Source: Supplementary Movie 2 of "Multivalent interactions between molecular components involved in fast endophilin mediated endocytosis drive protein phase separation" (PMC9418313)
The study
The authors use purified proteins and artificial membranes, with no cells, to examine how endophilin, a membrane-binding protein of fast endophilin-mediated endocytosis, interacts with partners such as lamellipodin (LPD), and what this does on membranes.

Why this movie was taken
It belongs to tests of how LPD affects endophilin-coated membranes. Giant unilamellar vesicles (GUVs; Methods for tubulation studies: DOPS/DOPE/DOPC with a trace of Texas Red lipid) were mixed with endophilin (1 µM, 10% Alexa 488-labelled), which forms membrane tubules on them. A C-terminal LPD fragment (residues 850–1250, Alexa 647-labelled, 100 nM final) was then added to the chamber solution and reached the vesicles by diffusion. One merged confocal panel: endophilin green, LPD magenta, overlap appears white; the lipid dye is not listed in the frame label. GUVs were imaged at their equatorial plane, 3.2 s per frame; the printed clock runs from 224.0 to 416.0 s. The time of LPD addition is not stated. Scale bar 10 µm.

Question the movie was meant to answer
Do the vesicles, their shape, position or attached membrane structures change when LPD is introduced, and where do the two proteins appear over time?

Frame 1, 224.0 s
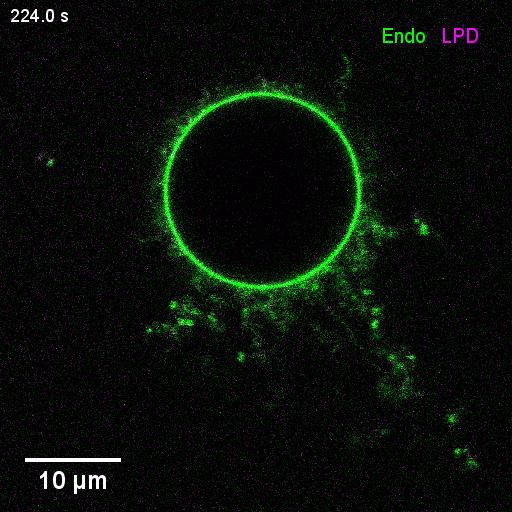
The system is a minimal version of an endocytic membrane: a cell-free lipid vesicle, purified endophilin, and the lamellipodin (LPD) fragment about to act on them. Endophilin dimers bind negatively charged lipids such as DOPS through a crescent-shaped N-BAR domain, whose amphipathic helices wedge into the outer leaflet. At sufficient coverage, this is known to bend membrane into narrow tubules. Each dimer also carries two SH3 domains, which bind proline-rich motifs in LPD's C-terminal region; ten such sites have been mapped there (PMC3801443). One LPD chain could therefore link several endophilins, and the experiment asks whether this reorganises the coat and its tubules.

At 224 s the vesicle is already coated and tubulated. Endophilin forms a continuous, even ring around a round vesicle about 20 µm across, while the dark lumen indicates that the membrane is intact and protein binds from outside. Endophilin-positive fuzz and beaded strands extend outward, mostly from one side, and are probably flexible tubules; the blur fits thermal motion. Isolated puncta may be tubules crossing the focal plane or detached fragments, since connections are not resolved. The ring carries only a faint signal in the LPD channel, about a fifth of endophilin's displayed level. It could be the first bound LPD or bleed-through from endophilin, so this is a near-baseline state rather than a proven LPD-free one.

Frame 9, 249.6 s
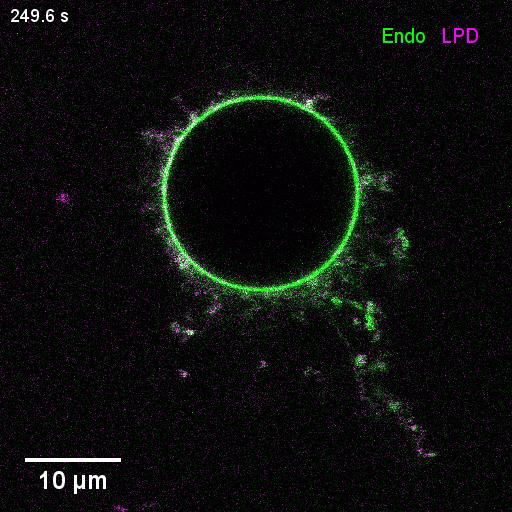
LPD is now reaching the vesicle and binding its endophilin coat. Overlap of the two proteins appears by about 234 s on tubules at one flank, and by 249.6 s LPD marks much of the fringe around the vesicle. The side with the longest tubules lags, still mostly endophilin alone near the vesicle. This order fits LPD diffusing in from one direction and being captured by the first SH3 domains it meets, so the coat probably acts as a sink that delays its spread.

LPD is clearest on tubules and puncta, where its signal relative to endophilin is about twice that on the ring. The ring is loading too, smoothly rather than in patches: its LPD signal has risen to more than double the starting level on the early flank but only about one and a half times on the far side. Protruding tubules may meet LPD first, or strong endophilin signal on the ring could lower the ratio. LPD-rich particles in solution may be protein clusters or membrane fragments.

The vesicle keeps its size and round shape. A thin strand running out toward the distant beads suggests that some are tethered. The fringe looks sparser in places, but constant tubule motion through the focal plane prevents calling this retraction yet.

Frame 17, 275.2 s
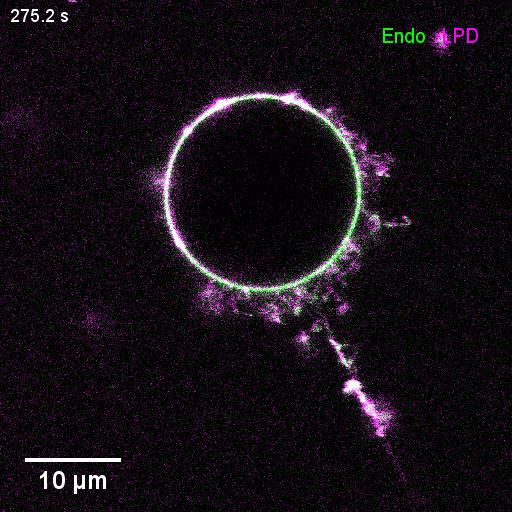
LPD has now loaded onto the vesicle's own coat, and the tubule network is condensing. LPD on the ring climbs steadily through this interval, roughly doubling, and on the flank where it arrived first it matches endophilin's displayed signal by about 272 s. The opposite side trails by roughly 13 s and still shows more endophilin alone, supporting a diffusion front slowed by capture.

The shape changes follow the same order. On the early flank, the fuzzy fringe gives way to thick, LPD-rich patches against the membrane, whereas tubules persist on the late side. Farther out, loose strands gather LPD-rich clumps from about 262 s, which line up by 272 s along a straighter, denser bundle. A faint LPD-positive thread continues beyond it.

LPD probably crosslinks SH3 domains on neighbouring tubules, zipping them together and onto the vesicle; protein condensation on the membrane could do the same. The straightening suggests stiffening or tension, though flow could align a tether. The vesicle stays round and about the same size. That does not tell collapsed tubules lying against it from tubules drawn back in, because thin tubules hold little membrane.

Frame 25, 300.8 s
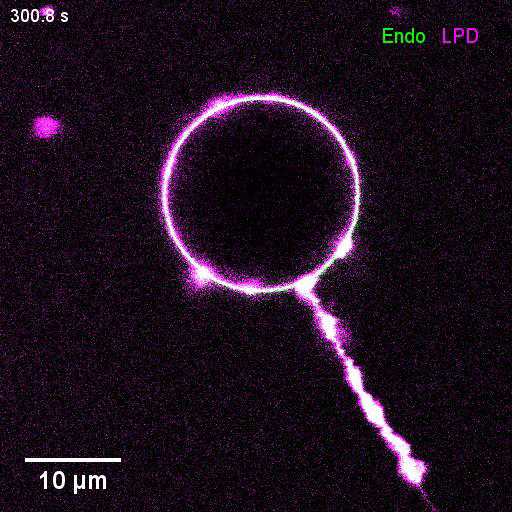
The late side of the vesicle now does what the early flank did: its endophilin coat loads with LPD and its loose tubules collapse, which strengthens the link between LPD arrival and tubule condensation. Between about 278 and 291 s the fringe pulls in to a few dense patches on the membrane, and by 297.6 s overlap runs almost all around an otherwise smooth ring.

The outlying strands, meanwhile, consolidate into one thick, beaded cable rich in both proteins, laid along the line of the earlier thin thread. A second clump gathers farther out on that line from 281.6 s and joins the first by 288 s. By 294.4 s the cable visibly meets the vesicle at a dense node, though the gap before may have been out of focus. Its far clump then shifts a few micrometres toward the vesicle, probably because crosslinked tubules zip and shorten, although drift through focus could contribute. The beads may be clumped tubules or protein condensates.

The vesicle stays about 20.3 µm across and round. Some tubule membrane could still have been reabsorbed: a change in diameter of even 0.1 µm would correspond to about 13 µm² of membrane, a great length of thin tubule.

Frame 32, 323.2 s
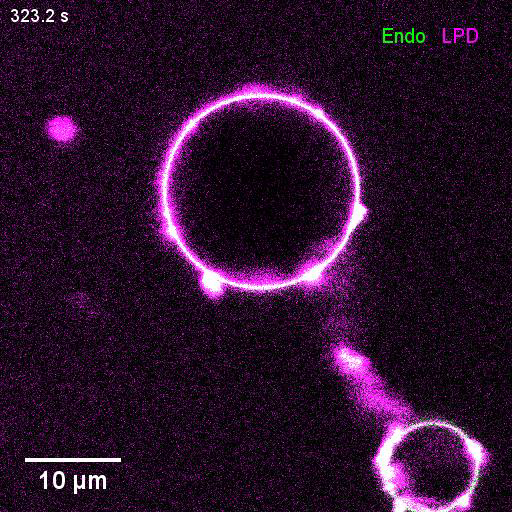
The cable turns out to bridge two vesicles, and the gap between them is closing. The faint thread beyond its far clump leads to a second endophilin-coated vesicle, about 10 µm across, which comes into view by 310.4 s with the cable attached. By 323.2 s the span has fallen from roughly 27 to 19 µm, about 0.6 µm per second, while the larger vesicle stays in place. This favours tether tension over flow as the cause of the cable's earlier straightening.

LPD probably draws the bridge in by crosslinking endophilin on neighbouring tubules, packing loose membrane into ever shorter bundles. The authors read the approach as LPD raising membrane tension, which would make a membrane tether pull harder; the two could act together, and neither tension nor force is measured here. The cable is thicker and more kinked by 316.8 s. Drift could contribute, and the cable's blur at 323.2 s means it has tilted out of focus, so the gap near the larger vesicle need not be a break.

The second vesicle also carries dense LPD-rich patches between smoother membrane, so condensation is not peculiar to one vesicle. On the larger vesicle LPD keeps building up, and the flank patch nearest the bridge slides nearly 4 µm away from it, farther than the other patches shift, so it is probably mobile on the membrane.

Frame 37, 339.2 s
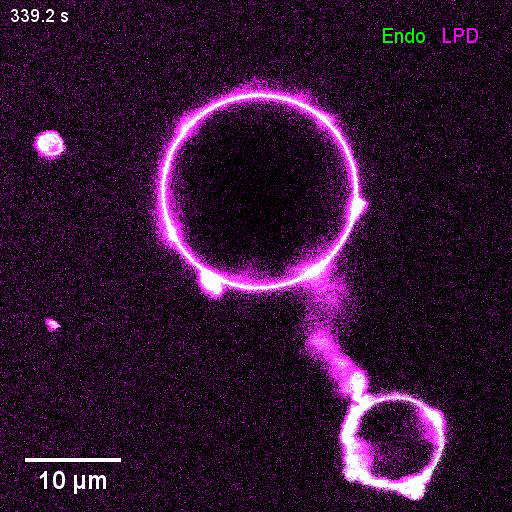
The two vesicles keep closing, because the bridge is still shortening. The smaller one moves steadily inward while the larger stays put, so the span falls from about 19 to 15 µm, at less than half the earlier rate. Its path also swings sideways, so the bridge, presumably anchored at the dense node, may be pivoting as it shortens, or drift adds to the pull.

The cable kinks and bunches near the smaller vesicle, ending in a dense bead rich in both proteins where it joins the membrane. This fits LPD crosslinking slack tubules into a compact mass, though reabsorption of tubule membrane could also shorten it. Diffuse LPD signal now spans the apparent gap at the larger vesicle, supporting a defocused link rather than a break.

The smaller vesicle's coat gains LPD, and its lower outline is straight-sided between dense patches, which perhaps pull on or stiffen the membrane. The larger vesicle stays round and unchanged in size. One free LPD-rich particle shows strong endophilin overlap once focused, suggesting a small coated membrane.

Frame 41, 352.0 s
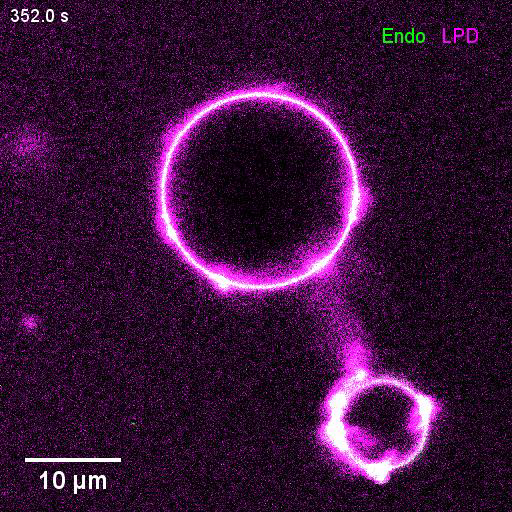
The bridge is still drawing the smaller vesicle in, but progressively more slowly: the gap falls by about 2 µm, to near 13 µm. Free particles drift sideways without approaching along the bridge axis, so drift may explain some lateral motion while the approach itself still fits a pull. Slowing is what one would expect if slack tubules have mostly been packed and the remaining crosslinked bundle resists shortening.

The dense bead at the smaller vesicle's junction shrinks to a small peak by 345.6 s, and a knob on the larger vesicle flattens. The bead most likely leaves the focal plane, because the whole cable blurs with it. The knob fades while the ring beside it stays sharp, so it may be spreading on the membrane or sliding out of plane.

The smaller vesicle becomes rounder, and several LPD-rich patches shift around it in the same direction, suggesting that it rolls under an off-centre pull. The upper free particle briefly shows a dark lumen, strengthening its identity as a small coated vesicle.

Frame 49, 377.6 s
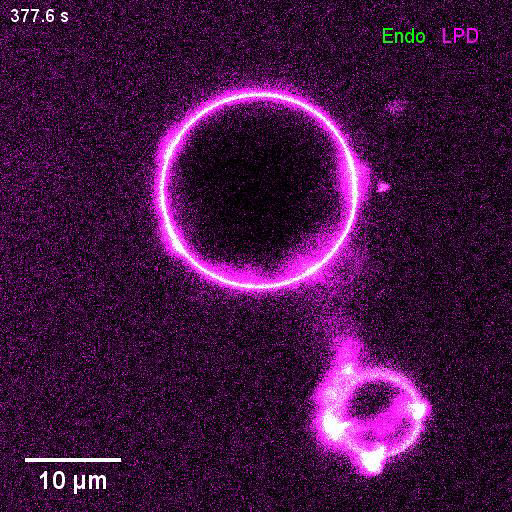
The bridge's shortening pauses. The gap falls by a little over 1 µm, to about 11.4 µm at 368 s, then reads about 12 µm as the smaller vesicle swings aside and back and slips out of focus, its apparent diameter dropping from about 9.5 to 8.8 µm. Axial movement could therefore explain the apparent reopening, and whether the bridge has reached its limit is unclear. The smaller vesicle's coat has not fused with the larger one's, so the crosslinked bundle still separates the pair.

On the smaller vesicle, LPD signal spreads across what looked like lumen while the outline blurs. Given an intact membrane, this is probably coat and collapsed tubules on a curved cap moving into focus, rather than protein entering. The flank patches shift downward on both sides, so axial movement or tilt fits this interval better than in-plane rolling. Dense endophilin–LPD foci persist.

The larger vesicle stays round and unchanged in size. One patch slides about 2–3 µm along its flank while a lower knob fades, so its patches may still be mobile, or the vesicle may be rotating slightly.

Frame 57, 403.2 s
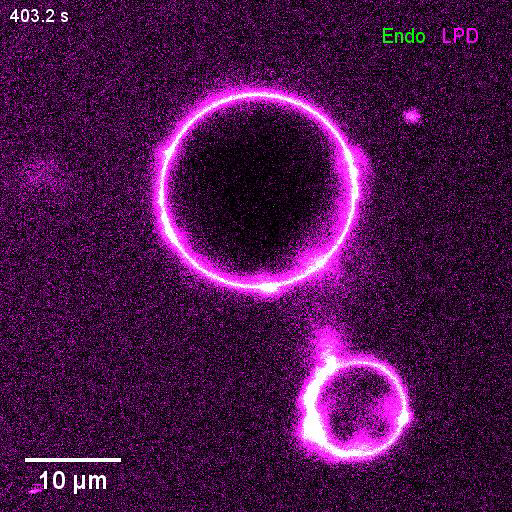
The bridge closes a little more, then holds while the smaller vesicle swings. The gap falls from about 12 to 9.7 µm by 394 s, part of this being the vesicle's edge coming back into focus, and then stays near 10 µm as the vesicle moves roughly 2 µm sideways. A short, flexible link that can pivot fits this. The coats still have not merged, supporting a crosslinked bundle that holds the pair apart.

On the smaller vesicle, the thick crescent rich in both proteins that lined one flank before the blur returns, now running up to the bridge junction, and the protruding lower clump flattens against the membrane. Much of this is refocusing, because the whole coat sharpens into a round ring as the signal across the lumen recedes. The flattened clump may be LPD-linked endophilin tubules spreading over the surface, or simply turning out of plane. The receding lumen signal supports a curved cap shifting through focus, not LPD entering.

On the larger vesicle, a compact patch appears at the lower pole by 387 s and slides nearly 2 µm toward the bridge side, so condensed patches remain mobile, or the vesicle is turning slightly. Its size is unchanged.

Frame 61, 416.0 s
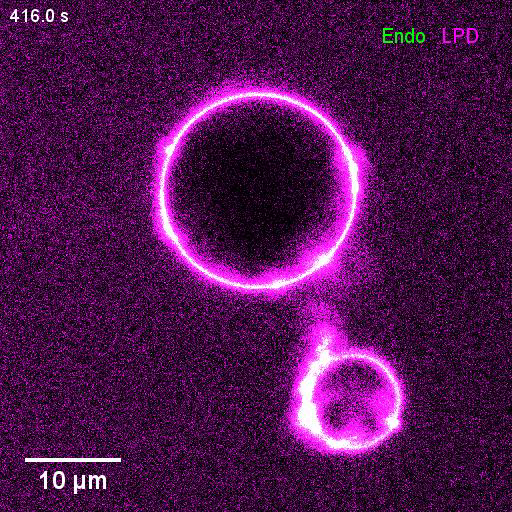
The bridge remains a short tether between two separate vesicles. The gap stays near 10 µm until about 413 s and reads about 9.2 µm at 416 s, a last step of roughly 0.6 µm that could be pivoting, further packing or jitter. The cable's base sharpens into a beaded spike rich in both proteins, and its hazy end reaches toward the larger vesicle, supporting a tilted, intact link.

On the larger vesicle, the lower patch slides about 1 µm toward the bridge side while others barely shift, favouring mobile condensates over whole-vesicle turning. The smaller vesicle keeps its thick crescent; fluctuating rim foci suggest tilt. A drifting particle briefly resolves into a coated vesicle about 2.5 µm across.

Overall, as LPD accumulated, loose endophilin tubules gave way to dense patches and a shortened tether, while the larger vesicle kept its size. LPD probably crosslinks endophilin through its SH3 domains, and may also raise membrane tension as the authors propose. This movie alone measures no tension, cannot exclude spontaneous rearrangement and cannot separate tubule packing from reabsorption.

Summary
Endophilin binds charged membrane through its N-BAR domain and bends it into tubules, while its SH3 domains bind LPD's proline-rich motifs (PMC3801443). At 224 s, an endophilin-coated vesicle about 20 µm across carried a loose fringe, probably of tubules, with at most faint LPD. LPD appeared on one flank's tubules by about 234 s and rose steadily on the ring from about 237 s, with the opposite side roughly 13 s behind. The fringe condensed in the same order, into membrane-bound patches by about 291 s, while distant strands formed a beaded cable joined to the vesicle by 294.4 s. From 310.4 s the cable proved to bridge to a second coated vesicle, about 10 µm across. The gap fell from roughly 27 µm to 15 µm by 339.2 s, then slowly and with a pause to about 9 µm at 416 s, without the coats merging. Probably LPD crosslinks endophilin and packs tubules into patches and a shortening bundle; the authors read the approach as raised membrane tension. LPD in solution was still rising at the end, so the system was probably not at equilibrium.

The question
Partly. Attached structures clearly change as LPD accumulates: the loose fringe at 224 s is condensing at 275.2 s and replaced by patches and a cable by 300.8 s. The larger vesicle keeps its size (about 20.3 µm), shape and place, whereas the smaller one moves toward it (310.4 to 416 s) and changes outline. Endophilin is on membrane from the start; LPD loads tubules ahead of the ring, and both concentrate in patches and the bridge. A companion vesicle in the authors' other movie shows the same order: its fringe persists while LPD is low, then collapses into patches at constant vesicle size. The movie does not prove cause, because it has no no-LPD control or stated addition time. Without a lipid channel, it cannot separate packing from reabsorption, and the strengthening LPD signal may mask endophilin.

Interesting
1. The bridge shortens as two vesicles approach, at about 0.6 µm per second at first and less than half that by 339.2 s. Crosslinked tubules may generate the pull as slack is zipped or reabsorbed, or a rise in membrane tension may make the tether retract. I am fairly confident of the approach, less so of the pull, since drift and tilt contribute. Test: track many pairs with LPD lacking its proline-rich motifs or SH3-mutant endophilin, and measure tether force with an optical trap.

2. Dense patches slide along the larger vesicle; one on its flank travels about 9 µm between 304 and 384 s, much farther than its neighbours, so rigid turning in the plane cannot explain it. They could be fluid protein condensates or clumped tubules. I am fairly sure they move, but unsure what they are. Test: photobleach both proteins, image lipid in 3D, and examine patches by electron microscopy.

3. The smaller vesicle is straight-sided between patches at 339.2 s, then rounds up. Patches may locally stiffen or pull on the membrane. My confidence is low, because tilt and focus change. Test: 3D imaging, with membrane tension measured by micropipette during LPD addition.

